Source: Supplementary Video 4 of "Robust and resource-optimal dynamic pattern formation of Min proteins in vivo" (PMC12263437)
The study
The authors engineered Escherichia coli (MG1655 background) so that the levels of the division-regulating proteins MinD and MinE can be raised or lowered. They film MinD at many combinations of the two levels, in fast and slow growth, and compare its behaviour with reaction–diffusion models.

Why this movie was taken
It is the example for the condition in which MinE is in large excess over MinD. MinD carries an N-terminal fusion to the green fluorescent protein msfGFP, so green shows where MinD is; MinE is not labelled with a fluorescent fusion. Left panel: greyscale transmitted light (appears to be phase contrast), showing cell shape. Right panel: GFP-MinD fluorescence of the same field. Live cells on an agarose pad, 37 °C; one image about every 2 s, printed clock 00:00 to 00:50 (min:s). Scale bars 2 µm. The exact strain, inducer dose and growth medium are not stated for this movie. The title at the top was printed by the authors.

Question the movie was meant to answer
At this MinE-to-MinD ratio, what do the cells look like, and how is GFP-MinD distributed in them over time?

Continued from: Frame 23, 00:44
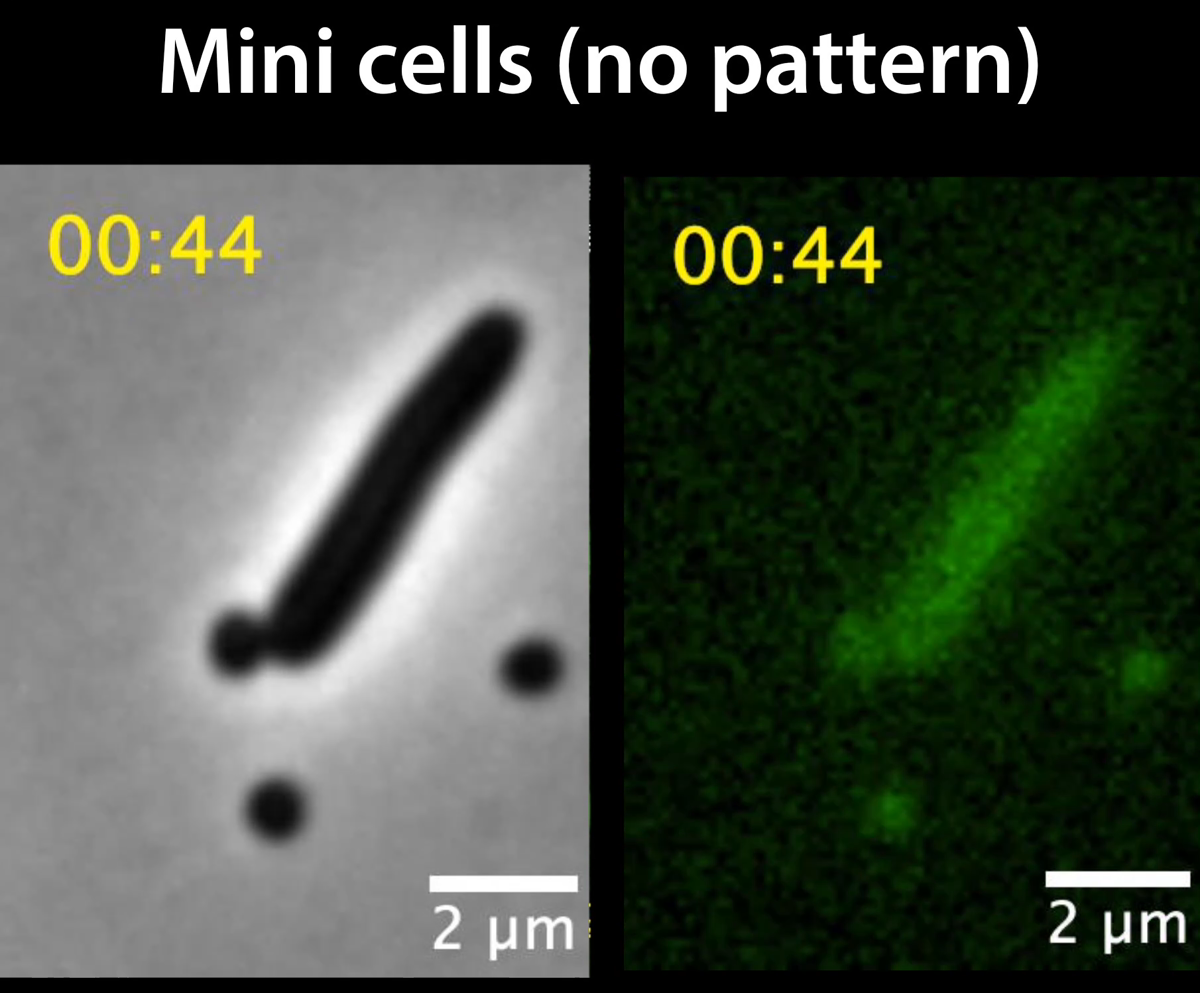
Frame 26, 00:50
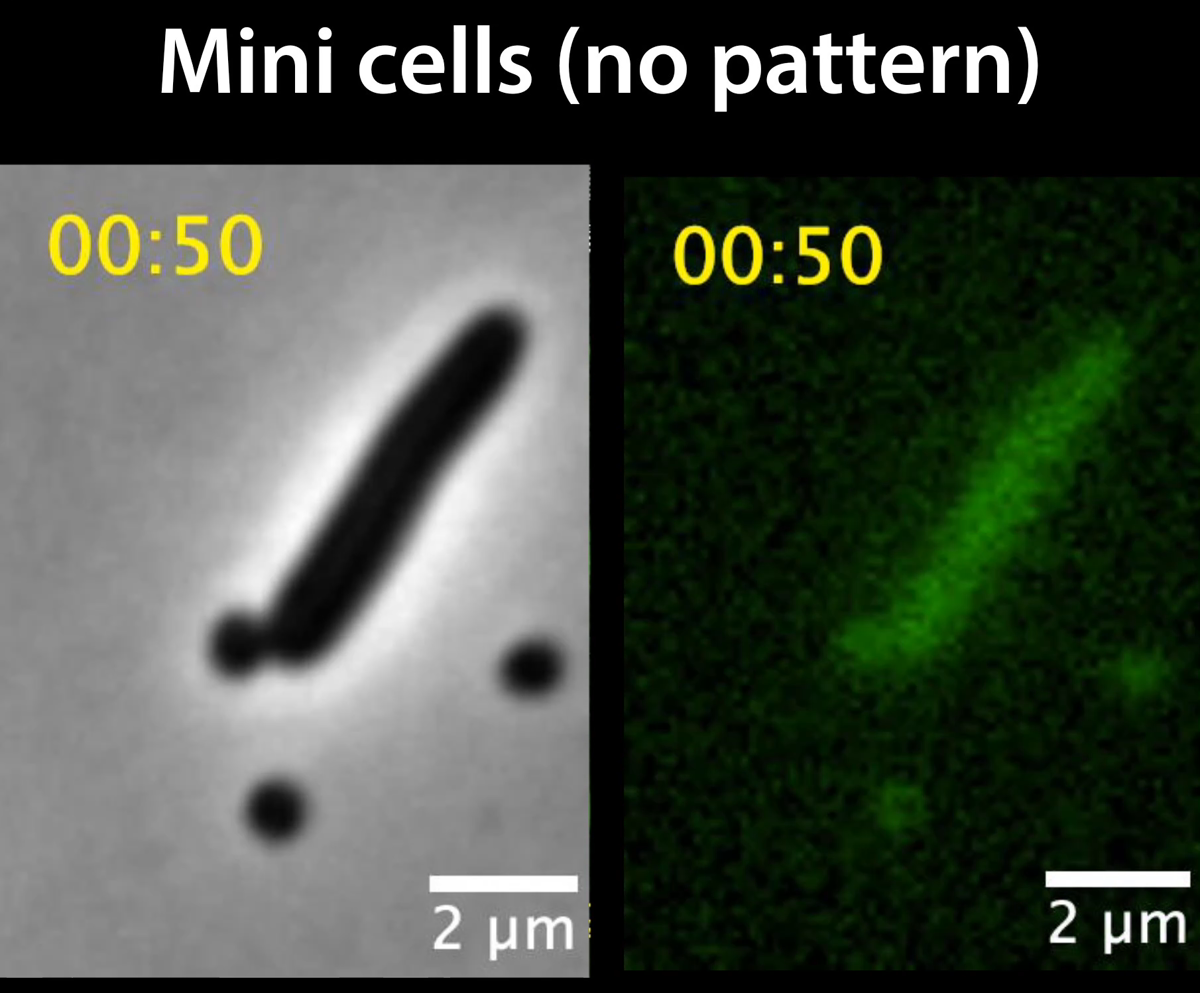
The Min system ends the movie as it began: GFP-MinD fills the rod at 50 s, about one and a half cycles of the study's wild-type cells, and no lasting membrane zone has formed. The pole away from the minicell dims by about a fifth at 00:48, its deepest dip, but largely recovers by 00:50, and the opposite pole does not brighten at the same moment, so this is flicker too.

The minicells extend this record backwards. Each takes at least minutes to pinch off, so the three beside the rod suggest that polar MinD protection was already missing before filming, although their parent cells were not seen. In other *min* mutants, divisions spent at poles leave the sister cell long, and this probably contributes to the rod's length of 5.5–6 µm.

GFP-MinD dips at the touching minicell's junction at 00:48 and looks continuous by 00:50, so whether the cytoplasm is shared stays unresolved; bleaching one side could test it. Overall, the movie fits excess MinE keeping MinD mostly cytoplasmic, without proving that MinE is the cause.

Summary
MinD-ATP normally binds the inner membrane, recruits more MinD and carries MinC, which blocks division-ring assembly. MinE stimulates ATP hydrolysis and releases MinD, and in wild-type cells this cycle sweeps MinD from pole to pole. With MinE in large excess, no such pattern appeared here. GFP-MinD filled the 5.5–6 µm rod at 00:00 and stayed spread along it to 00:50, about one and a half of the roughly 32 s cycles in the study's own wild-type movie. The two halves of the rod never differed by more than about a tenth of the mean signal per side, whereas wild-type cells put up to about twice as much MinD in one half as in the other. The pole away from the minicell fluctuated most: about a sixth to a fifth brighter at 00:14 and 00:24, and a fifth dimmer at 00:48, each time without an opposite change at the other pole. MinE probably strips MinD off before it can build a zone, leaving it mostly cytoplasmic and MinC too weakly recruited to guard the poles. The three minicells, present from the start, fit earlier polar divisions, which the movie did not capture. The rod formed no new constriction. The rod's GFP-MinD signal fell by roughly a quarter while the background fell further, so bleaching or illumination explains the dimming better than MinD loss.

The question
At this ratio the field contains one long rod and three spheres about 0.8 µm across, matching minicells; one touches the rod's pole. GFP-MinD is spread through the rod and present in the minicells, with no sustained zone, gap or oscillation. The movie answers the descriptive question clearly for this rod: 00:00, 00:12, 00:28, 00:36 and 00:50 all show essentially the same distribution. It answers only partly in a wider sense. One rod cannot represent the population, 50 s cannot exclude a very slow cycle, and blur and noise hide weak membrane binding. Nor does it show that excess MinE is the cause: the separate wild-type movie shows what an oscillation would look like, but there is no comparison of the same strain at lower MinE.

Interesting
The touching minicell sits beside the rod's axis. The cell outlines show a lasting narrow waist between them, and GFP-MinD is on average lower there, although noise hides the dip at some moments (clear at 00:48, not at 00:50). It could be a skewed septum, a daughter that swung aside after separation, or an unrelated neighbour. The offset is clear, its cause is not. A membrane dye, division time-lapse and bleaching one side would test lineage and cytoplasmic sharing.

The two separate minicells reach a bit under 60% of the rod's GFP-MinD brightness. A sphere this small holding the same concentration should look about that dim once blurred, so there is no sign that they inherited or kept less MinD. The touching one looks brighter, but it sits in the rod's glow. A freely diffusing red protein as a volume reference would settle it.

The pole away from the minicell both brightens and dims, more than the other pole or the middle. Noise or small focus changes in a narrower end are most likely; small MinD fluctuations that die out before making a pattern are a speculative alternative, best illustrated by the rise and fade at 00:22–00:28. Brighter imaging of many cells, compared with cytoplasmic GFP, could separate them.

